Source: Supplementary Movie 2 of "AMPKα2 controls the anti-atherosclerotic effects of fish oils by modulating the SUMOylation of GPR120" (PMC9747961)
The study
The authors use mice, cultured vascular smooth muscle cells (VSMCs) and patient samples to ask whether the energy sensor AMPKα2 matters for the effects of fish oils on atherosclerosis and inflammation. GPR120 is a cell-surface receptor for omega-3 fatty acids such as DHA.

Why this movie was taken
It is one of a set following GPR120 in living cells given DHA. This one shows primary mouse aortic VSMCs lacking AMPKα2 (AMPKα2−/−); companion movies show wild-type cells, and AMPKα2−/− cells also given the drug ML792. Green is GPR120 fused to turbo GFP (GPR120-tGFP), expressed from a transfected plasmid; there is no other marker. Single panel, fluorescence time-lapse (the methods name a confocal microscope). The printed clock runs from 0:00:00 to 0:59:31, 120 frames, so about 30 s apart. Scale bar 10 µm. The DHA dose for this movie and the exact moment of its addition are not stated.

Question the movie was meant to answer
In cells without AMPKα2, does the distribution of GPR120-tGFP within the cell change during about an hour with DHA, and if so, where and when?

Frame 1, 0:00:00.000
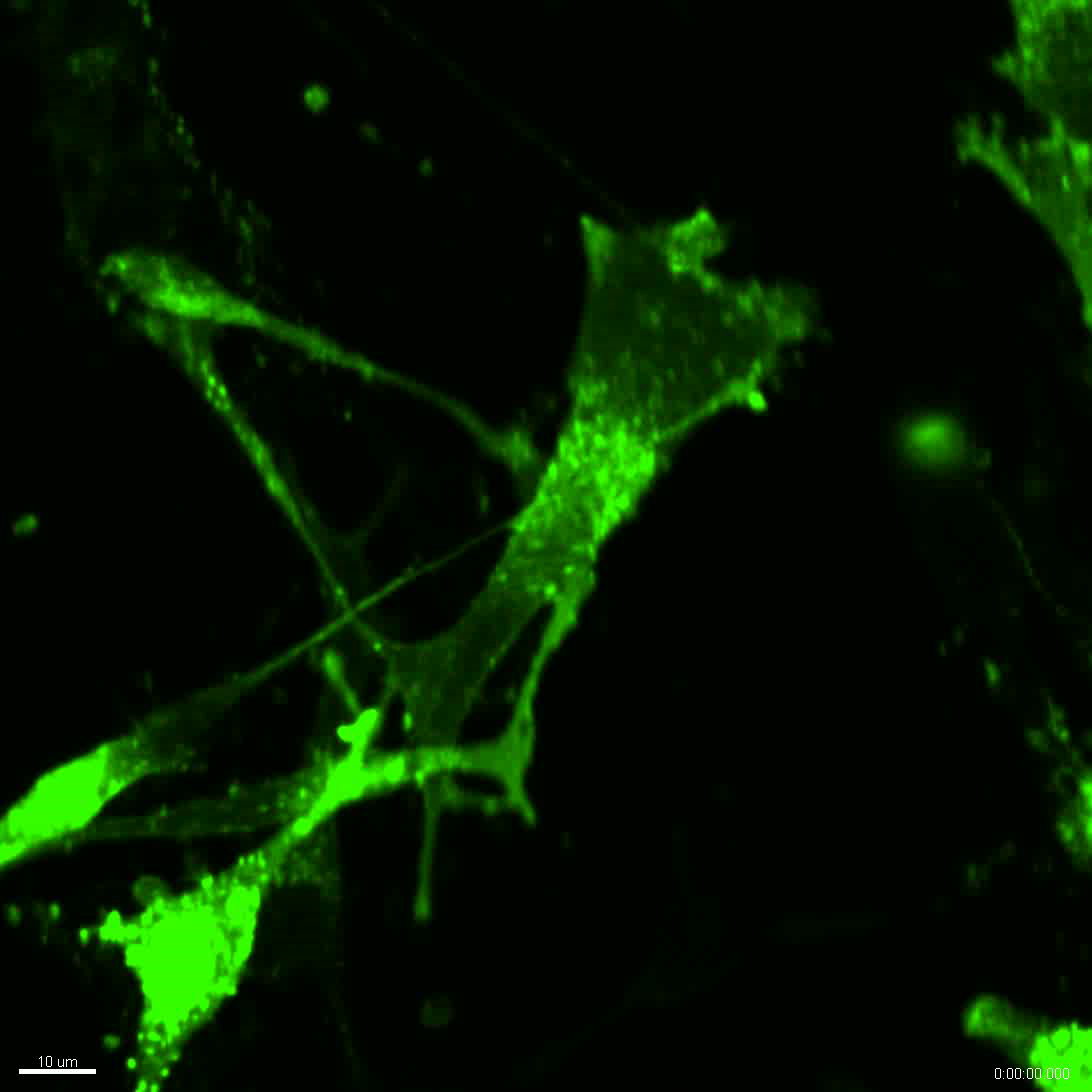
These are vascular smooth muscle cells from the aorta of mice lacking AMPKα2, spread in culture and carrying GPR120-tGFP. GPR120 is a G-protein-coupled receptor that senses long-chain fatty acids such as DHA at the cell surface. In other cell systems, agonist binding triggers Gq signalling and β-arrestin recruitment, and the arrestin both carries an anti-inflammatory signal and helps pull the receptor into endosomes. Surface GPR120 is therefore a balance of delivery, internalisation and recycling, and the experiment asks whether DHA shifts that balance when AMPKα2 is missing.

At the start, the receptor is already in several places. In the central cell, it outlines the ruffled margin of the broad, thin lamella and the slender processes, as expected for a membrane protein, while dense puncta crowd the thicker cell body. Those puncta are probably endosomes or secretory carriers, but without an organelle marker I can't separate them from receptor clusters on the upper membrane. Expression varies widely from cell to cell, as transfection usually gives. Two neighbours are so loaded that their bodies are saturated, hiding any internal redistribution, though one shows vesicle-like or bleb-like beads around its edge. The central cell and the thin processes are the more readable places to watch. Because the time of DHA addition isn't given, this may not be a true resting state.

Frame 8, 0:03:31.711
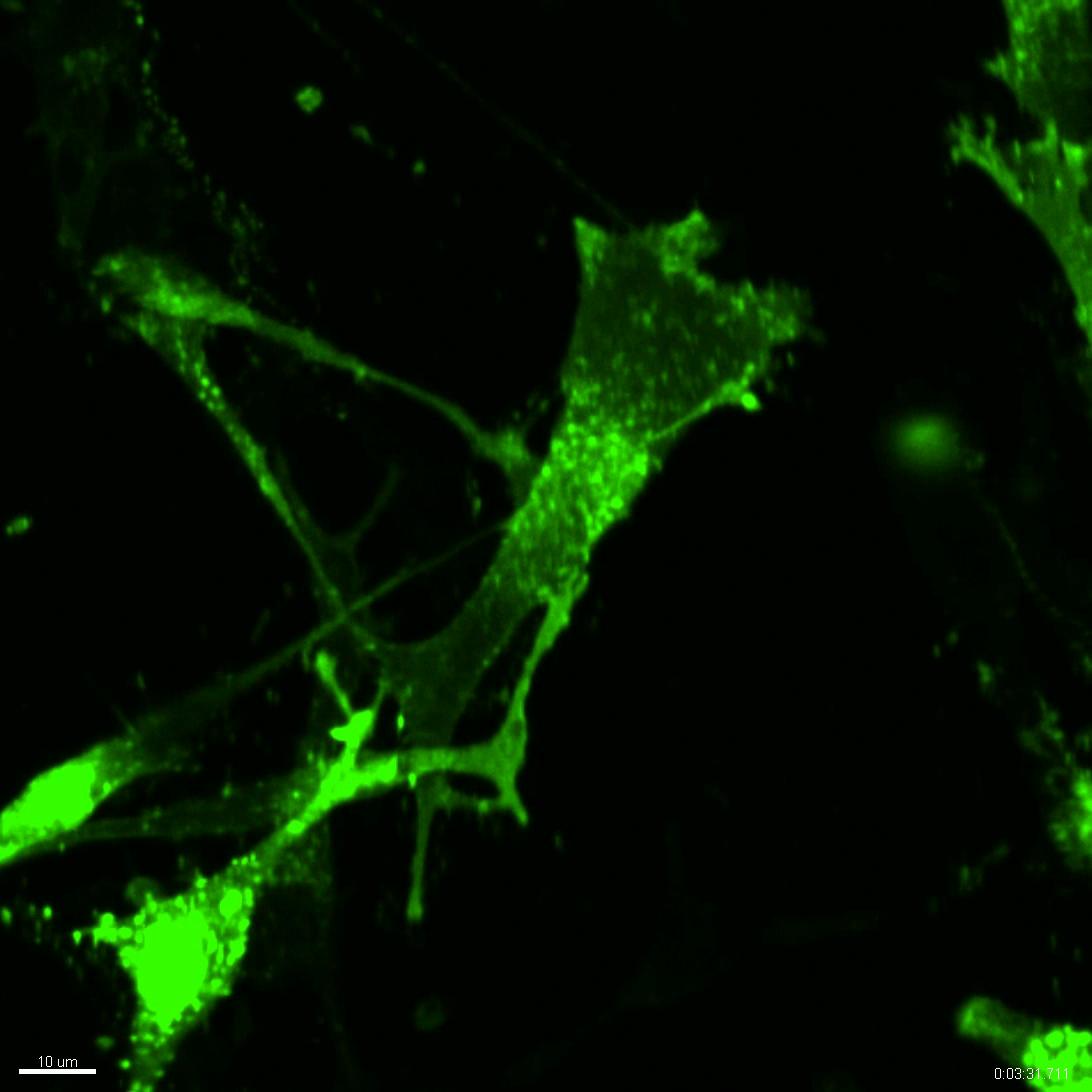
GPR120 keeps the same distribution over these three and a half minutes. In the central cell, the receptor still marks the ruffled lamellar margin and the slender processes, and puncta still crowd the cell body, with no clear loss from the edge or build-up inside. The lamella neither advances nor retracts.

The puncta across the lamella and body do look more distinct, which could be taken for receptor gathering into clusters or early endosomes. However, the opening images are coarsely compressed and sharpen everywhere at once, in loaded neighbours and faint fibres alike, so this isn't evidence of new clusters. The clearer view does show packed, receptor-rich round bodies in the overloaded neighbours, although blebs remain possible at the rim.

In other cells, activated GPR120 is taken inside together with β-arrestin-2 (PMC4100060), but without a known time of DHA addition this early stability can't be read as a failure to respond.

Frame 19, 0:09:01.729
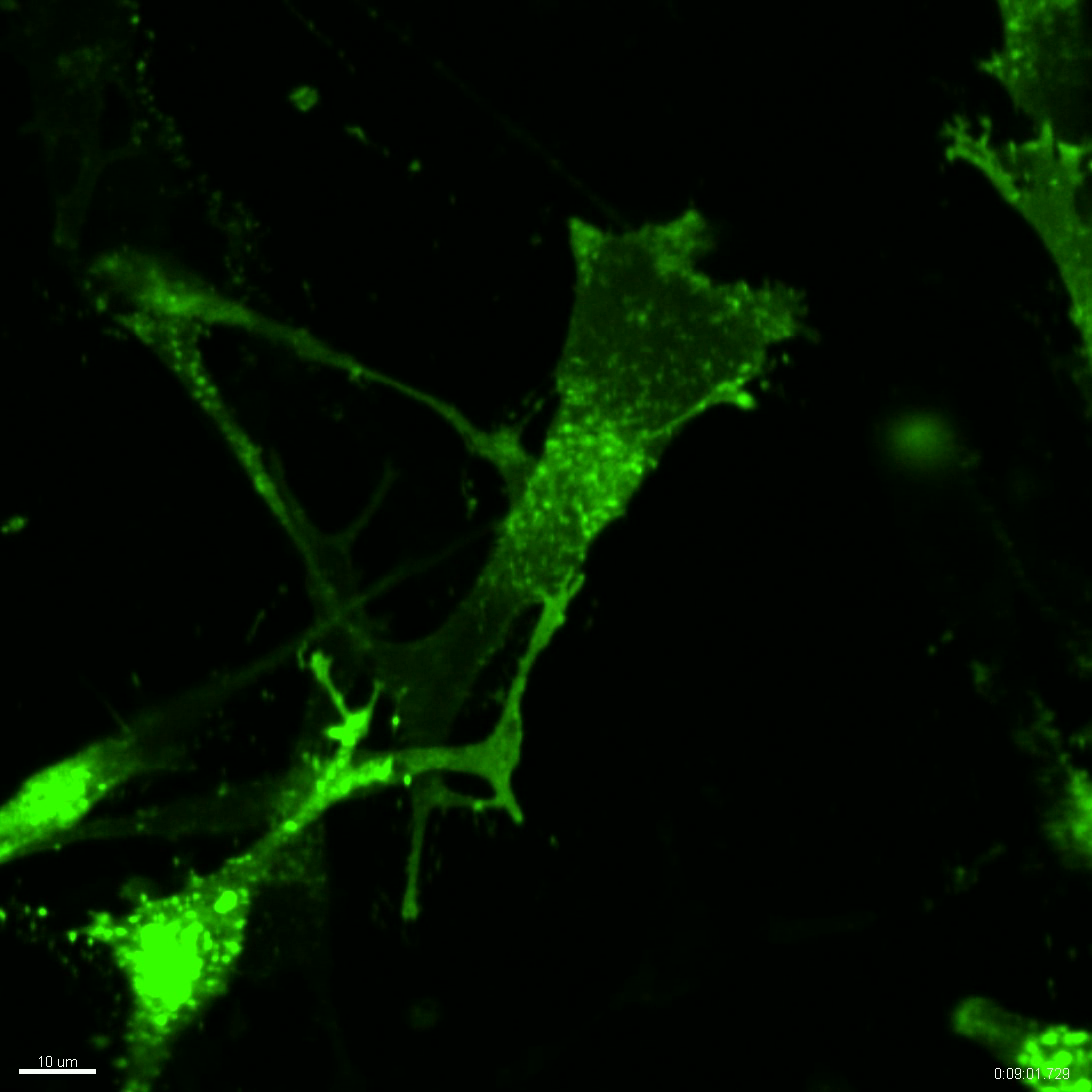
GPR120 still shows no net move between the surface and the interior by nine minutes. In the central AMPKα2−/− cell, receptor leaving the membrane for endosomes should dim the edge while the interior puncta brighten or gather towards the nucleus. Instead, the margin and the cell body both lose about a fifth of their signal, so their ratio doesn't change.

Receptor-bearing debris and an out-of-focus rounded body fade by as much, which fits a small focus change, weaker illumination or photobleaching better than receptor degradation. As the overloaded spindle-shaped neighbour drops below saturation, its body shows a granular receptor pool that was probably there already, not newly formed vesicles.

Once the common drift of the field is allowed for, about three quarters or more of the central cell's resolvable puncta sit where they did five and a half minutes before. Endosomes and secretory carriers in living cells usually wander within seconds, so this stillness is unexpected for trafficking vesicles. The lamella and branched processes also hold their shape.

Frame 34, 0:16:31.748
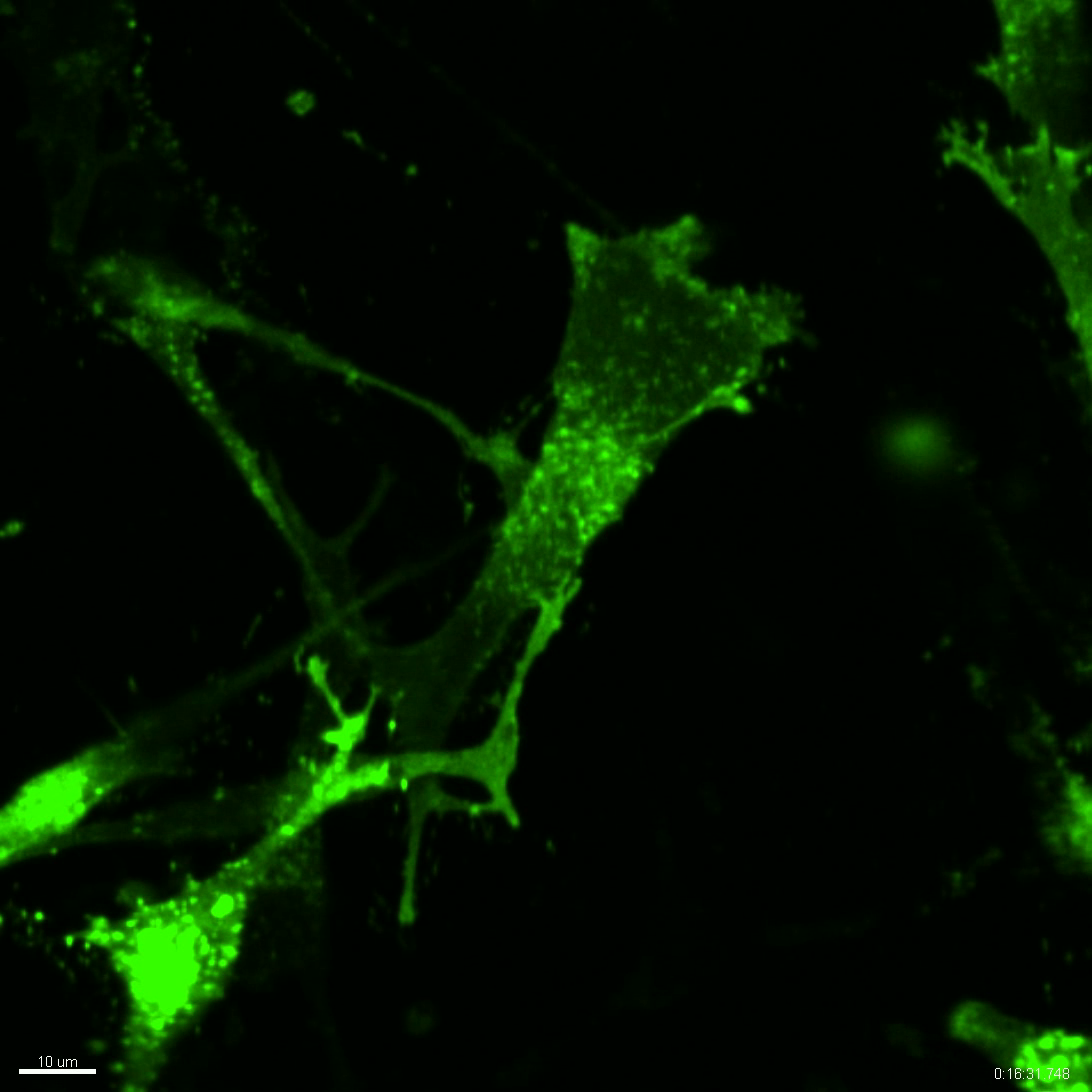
GPR120 shows neither net redistribution nor visible vesicle movement in these AMPKα2−/− cells between nine and sixteen and a half minutes. In the central cell, more than nine in ten of the resolvable puncta, over the lamella and the cell body alike, remain within about 0.3 µm of where they were, and the margin keeps its share of the signal. The large receptor-rich beads in the overloaded neighbours are just as fixed.

That is a stronger result than an unchanged average. Ongoing uptake and recycling could balance in total, but the carriers would still shuffle, and these don't. Stationary clusters in the surface membrane could explain some puncta, but not why the beads, ruffles and process tips are motionless too. The cells may therefore be broadly arrested, perhaps by poor health, energy loss, cold or fixation; nothing here reports which.

The whole field drifts slightly, which isn't migration. If trafficking has stopped altogether, an unmoving receptor says little about what DHA does to GPR120 without AMPKα2.

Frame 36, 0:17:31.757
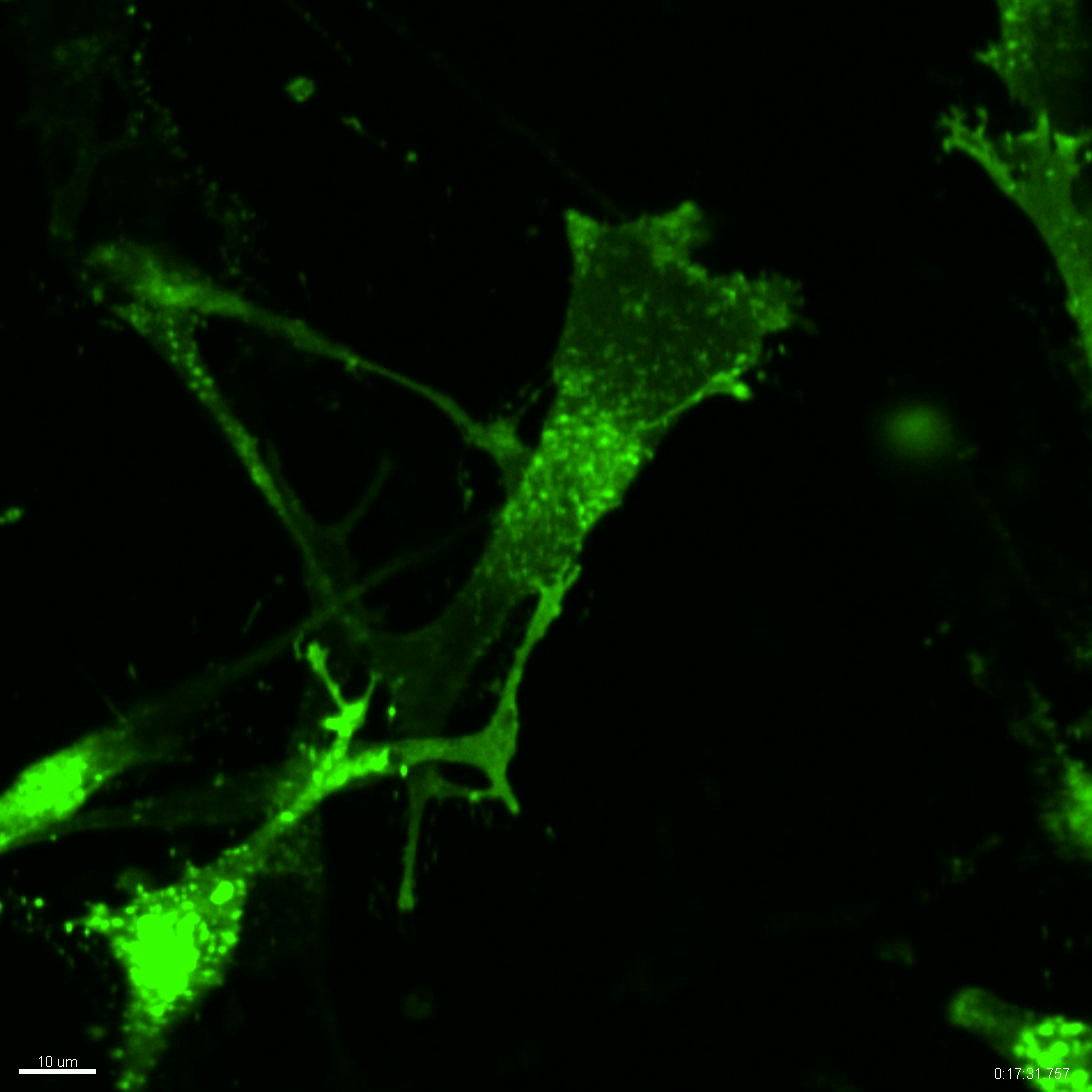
GPR120 does not redistribute in these AMPKα2−/− cells over this minute, and its puncta don't move within the cells. In the central cell, the receptor still marks the ruffled lamellar margin and the slender processes. All the cells shift together by 1.7 µm, along with the attached fragments around them, so this is movement of the field rather than migration.

One minute is long enough for small endosomes or secretory carriers to travel several micrometres on microtubules in other cells. Here nearly all the fine puncta over the lamella and body, as well as the large beads in the overloaded neighbours, keep their places relative to the cell outline. This supports immobile receptor-bearing structures of every size, not just a slow store of large ones. Receptor could still exchange through carriers too faint or fast to resolve, but none is visible.

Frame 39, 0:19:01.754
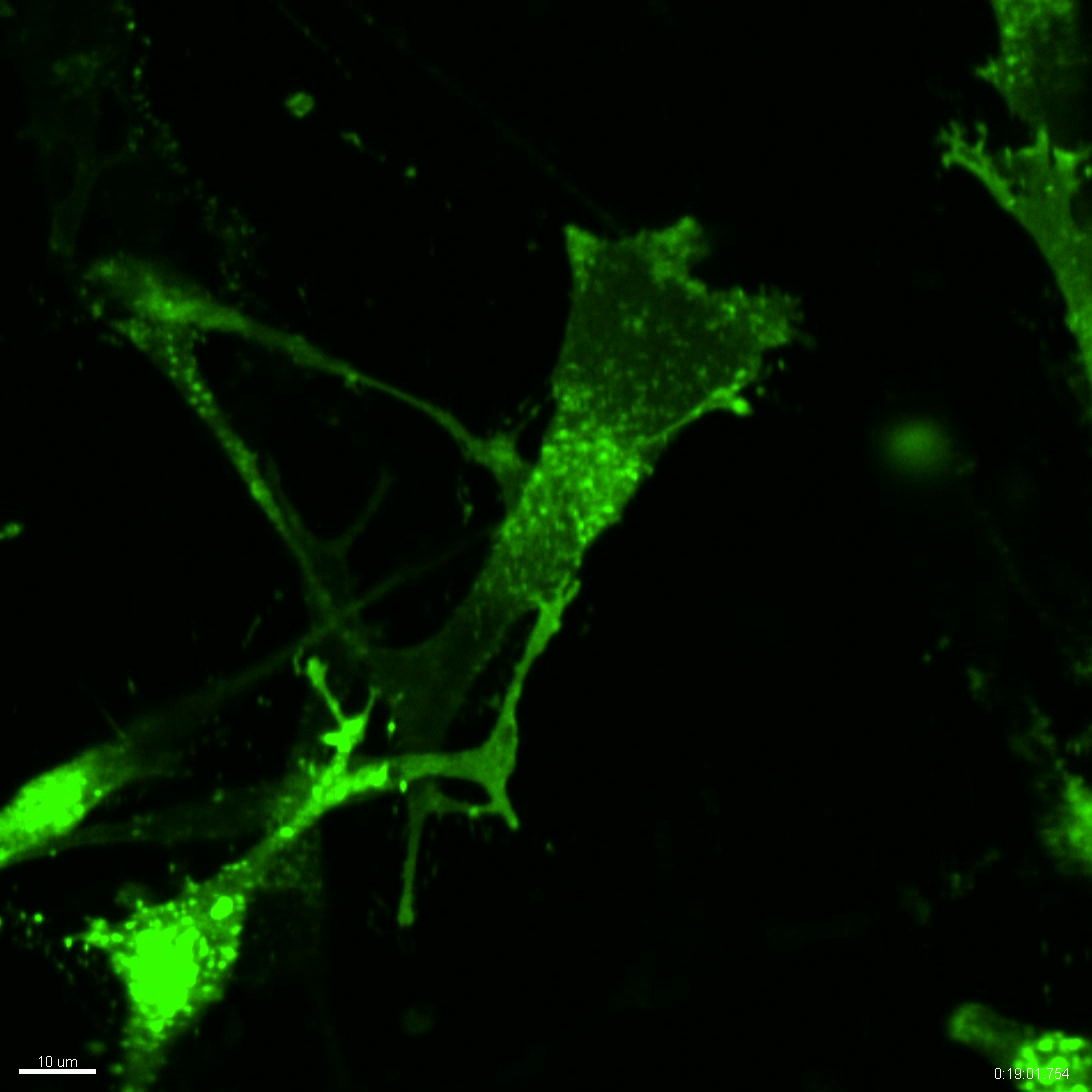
GPR120 again shows no shift between surface and interior in these AMPKα2−/− cells over a minute and a half. In the central cell, the receptor keeps marking the ruffled lamellar margin, and the puncta over the lamella and cell body stay in their individual places. The heavily loaded neighbour keeps its largest bead and the smaller ones around it in the same arrangement, with no fusion, splitting or directed travel. A slow storage or degradative compartment could look like that, but since the small puncta are equally still, the beads needn't be a special kind of compartment.

The branched processes hold their tips in place relative to one another. Cells and attached fragments move together by about two micrometres, so the field is still shifting and the cells are not crawling. This short interval adds to the impression of arrested traffic rather than of receptor selectively held at the surface.

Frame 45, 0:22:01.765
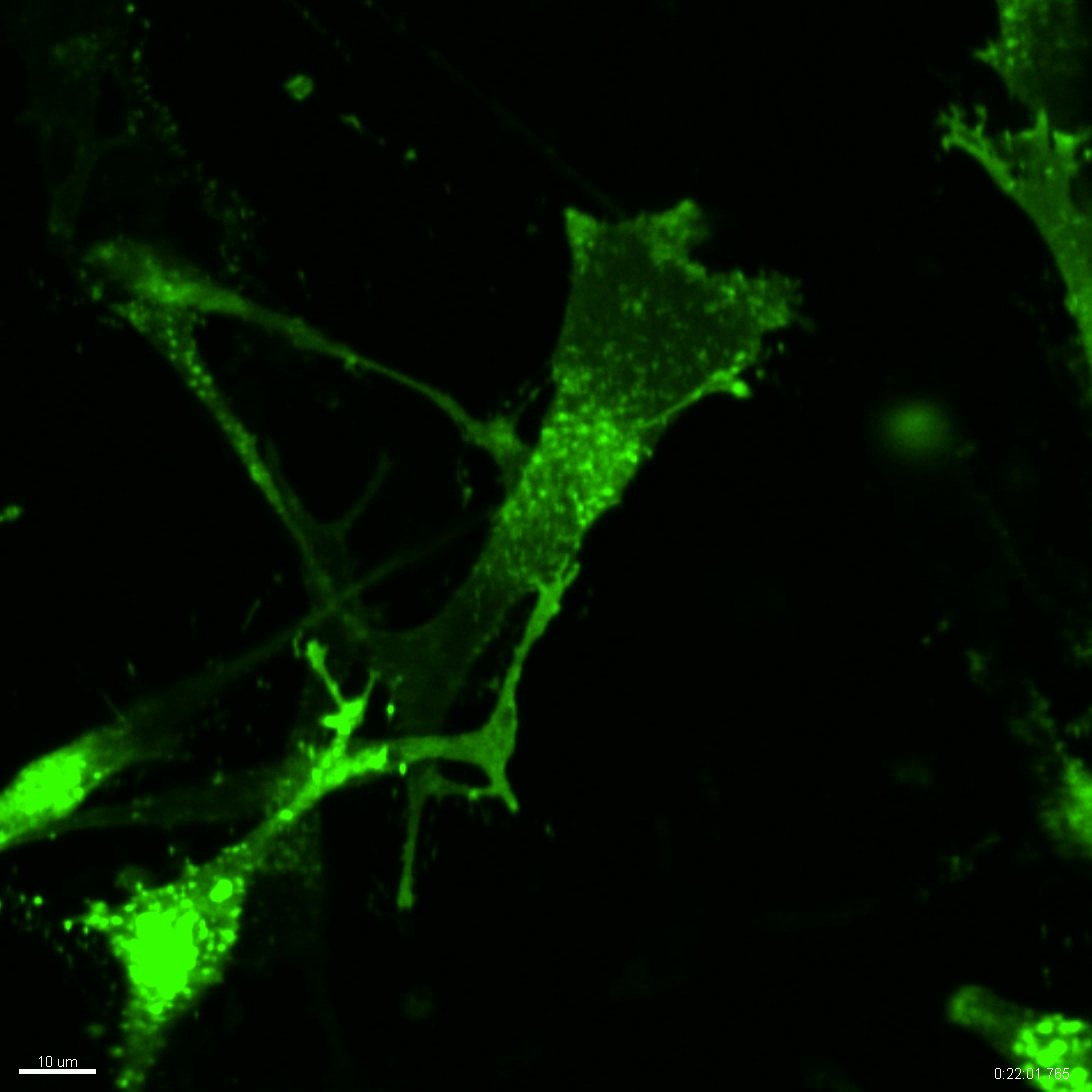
GPR120 stays in the same places in these AMPKα2−/− cells from nineteen to twenty-two minutes. In the central cell, the receptor still outlines the ruffled lamellar margin and the slender processes in the same proportion to the body. About 95% of the puncta over the lamella and body keep their positions and are no softer or more merged than before, so there is no sign of endosome fusion or of gathering beside the nucleus.

The heavily loaded neighbour keeps its large beads in the same arrangement, and the branched processes neither extend nor retract. Cells and attached fragments again shift together by about two micrometres, which is the field moving.

Uptake matched by return would still need moving carriers, and none is seen. The unchanged pattern could be what retained surface receptor looks like, but internal traffic seems stopped as well, so it can't be attributed to a specific effect of AMPKα2 loss on the receptor.

